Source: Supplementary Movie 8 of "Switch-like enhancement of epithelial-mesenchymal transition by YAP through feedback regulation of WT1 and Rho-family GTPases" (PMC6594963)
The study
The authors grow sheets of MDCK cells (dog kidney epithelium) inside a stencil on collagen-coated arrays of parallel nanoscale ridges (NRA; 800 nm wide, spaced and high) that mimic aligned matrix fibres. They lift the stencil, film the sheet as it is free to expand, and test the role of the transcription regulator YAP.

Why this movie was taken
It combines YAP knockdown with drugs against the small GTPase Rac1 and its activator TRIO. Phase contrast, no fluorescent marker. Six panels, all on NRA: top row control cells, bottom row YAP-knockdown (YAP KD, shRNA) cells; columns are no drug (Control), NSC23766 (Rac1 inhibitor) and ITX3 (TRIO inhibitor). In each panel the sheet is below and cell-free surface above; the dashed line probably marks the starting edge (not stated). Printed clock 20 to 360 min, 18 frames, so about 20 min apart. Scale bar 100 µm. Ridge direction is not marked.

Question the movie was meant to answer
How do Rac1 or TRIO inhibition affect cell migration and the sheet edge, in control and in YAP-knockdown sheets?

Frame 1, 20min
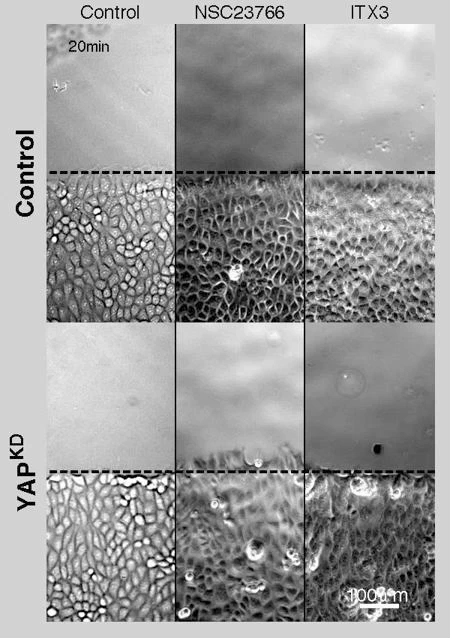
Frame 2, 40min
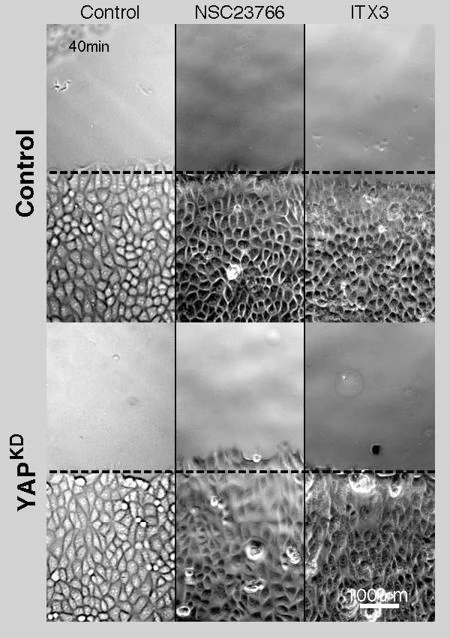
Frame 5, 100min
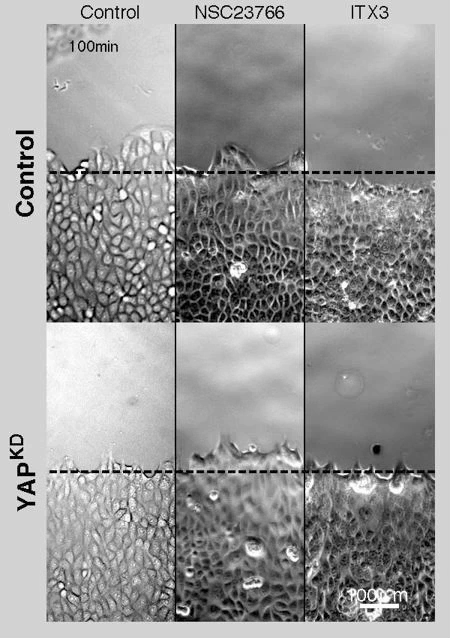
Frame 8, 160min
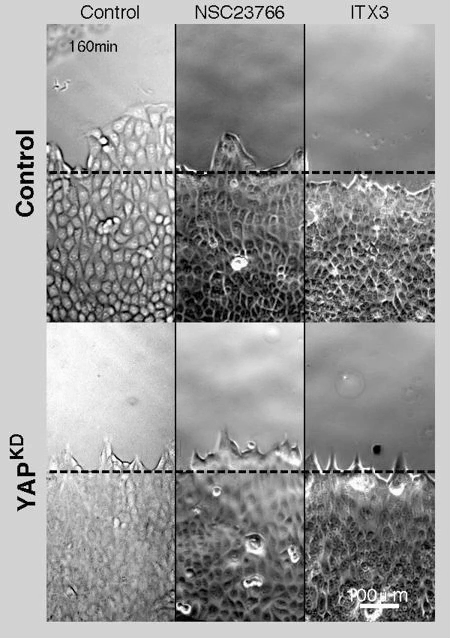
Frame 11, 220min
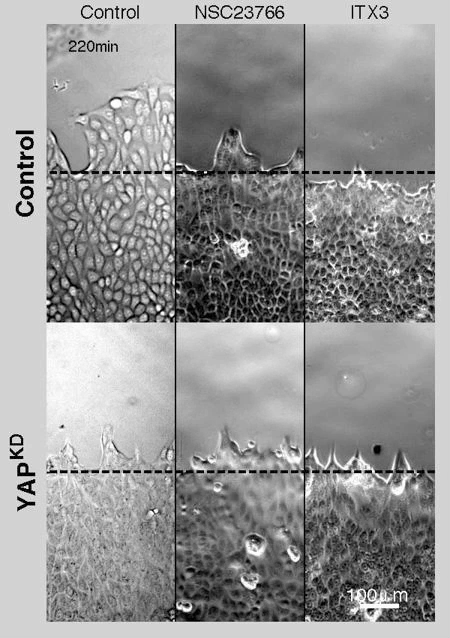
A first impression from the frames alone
NSC23766 slows followers in control sheets but hardly in YAP KD sheets. Seen (estimates in the notes): followers move about 175 µm undrugged versus 70 µm in NSC23766 in control, but about 50 versus 45 µm in YAP KD. Inference: the effects on interior movement are not additive, as expected if YAP and NSC23766-sensitive Rac1 activation support the same part of follower movement. The edge behaves differently: in YAP KD, NSC23766 still causes stalling and retreat, so edge stability may need Rac1 independently of YAP. One field each, and a floor effect is possible.

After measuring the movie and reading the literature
Rac1 drug slows YAP-depleted sheets less
In one filmed field per condition, blocking Rac1 slowed a normal kidney-cell sheet far more than a sheet already slowed by loss of YAP; the authors already plot this comparison, and their pooled tracks show a smaller but significant slowing in the YAP-depleted sheets, so "hardly" overstates it.

The deciding tests, replicate fields and row-resolved Rac1 activity in YAP knockdown, cannot be run from this movie, which holds one field per condition. What follows describes four fields.

When an epithelial sheet is freed on ridges, front cells speed up. The first reader saw NSC23766 slow interior cells strongly in the control sheet but hardly in the YAP-knockdown sheet, and inferred that YAP and Rac1 support the same part of follower movement.

The ordering is in the pixels. Within 130 µm of the line, speed fell from 28.7 to 15.7 µm/h in control and from 14.1 to 13.6 in YAP KD; the difference between drops was 12.6 µm/h, within-field interval 5.4 to 19.2. Deeper rows gave 5.2 (-1.2 to 12.1) over the whole movie, and a clear difference only late. Masking stuck debris did not change this.

Net displacement speaks against "hardly". Tracers lost 50, 50 and 27% in control and 25, 45 and 59% in YAP KD, front to rear. Fractional losses of forward velocity near the front overlap. The undrugged YAP KD field also tracks poorly in its first hours, and the control field is dominated by one outgrowth.

At the edge, drugged YAP KD stalls and its tips round up without net retreat; drugged control stalls too. The edge-specific claim is weak.

The paper already reports the central result. Figure 5c shows marginal speeds converging under NSC23766, n.s. between 92 control and 30 YAP KD cells; Supplementary Figure 14 plots it by depth. The blot shows lower TRIO and active Rac1 in YAP KD, and the text draws the same conclusion.

Those curves correct the follower wording. By eye, the drug removes 57% in control and 25% in YAP KD near the edge, but 18% and 25% at 175 µm, and 18% and 24% at 245 µm; at 315 µm it is about 22% and 0%. YAP KD slowing is marked significant at four of five depths. YAP loss itself acts mainly near the front. A front-only interaction is my inference; the movie's late deep rows speak against it.

An absolute floor is unlikely, since ITX3 slows YAP KD further. A softer floor or toxicity remains possible; the listed 100 mM dose is probably a misprint.

Verdict: a real ordering in one set of fields, already published, with "hardly" and "follower" overstated. Cause is untested here.

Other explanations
1. Floor effect (about 20% as main cause). For: drugged genotypes converge to about 8-13 µm/h from unequal baselines. Against: ITX3 takes YAP KD lower, about 8 at the margin and 5 deep (Supp Fig. 14), and block matching reads 7.7 and 8.5 µm/h means in the ITX3 panels, so there is no absolute floor under NSC. A softer floor is not excluded.
2. Field and imaging differences shape the movie contrast (about 60% that they contribute). For: one strong outgrowth in control; poor tracking in undrugged YAP KD; YAP KD + NSC starts ahead with stuck debris. Against as sole cause: debris masking and a late-only window keep the absolute interaction, and the paper's pooled tracks give the same ordering.
3. Off-target or toxic drug effect (about 20%). For: Methods list NSC23766 at "100 mM", probably a misprint; rounded edge cells and clumps in YAP KD + NSC. Against: interior cells keep moving at about 13 µm/h. No viability data seen. Untested.
4. Edge stability needs Rac1 independently of YAP (about 10%). For: YAP KD + NSC tips stall and round while undrugged YAP KD fingers extend. Against: the NSC edge stalls in 2 of 2 genotypes here, no net retreat measured, one field each.

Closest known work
PMC6594963 (source, opened) is nearest: same cells, drug, movie and conclusion. Left over: only the uncommented percentage loss by depth, and edge stall.
PMC12377714 (opened by search terms): MDCK confinement release; Rac1 dominant-negative or knockdown suppresses front-biased Ras activation, which also depends on Merlin. Same cell type; no YAP knockdown x NSC23766 test in passages read.
PMC4149355 (abstract only): Rac1 inhibition slows peripheral MDCK cells in sheet folding; no YAP.
PMC9138672 (abstract only): Rac1 versus YAP in Ras-transformed MDCK aggregates; different process.
PMC3253119 (abstract only): TRIO drives Rac1-dependent spreading and migration in HeLa; no YAP or sheets.

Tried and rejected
Stage drift: rejected where debris could be registered. Tracking saturation: rejected, synthetic shifts recovered. Stuck debris as cause of low contrast between YAP KD panels: masking changed little. Movies 6 and 11 as replicates: rejected, reused fields. Movie 5 as an independent YAP KD field: patch match low, but its late edge looks like a shifted crop of the same field, so not counted. Edge tracing of undrugged control after frame 9 failed; late undrugged YAP KD values distrusted. Net edge retreat in YAP KD + NSC: not found. Movie 9 deep rows in drugged YAP OE: panel too short. Literature: no independent YAP KD x Rac1 inhibitor sheet experiment found in seven title and abstract searches.

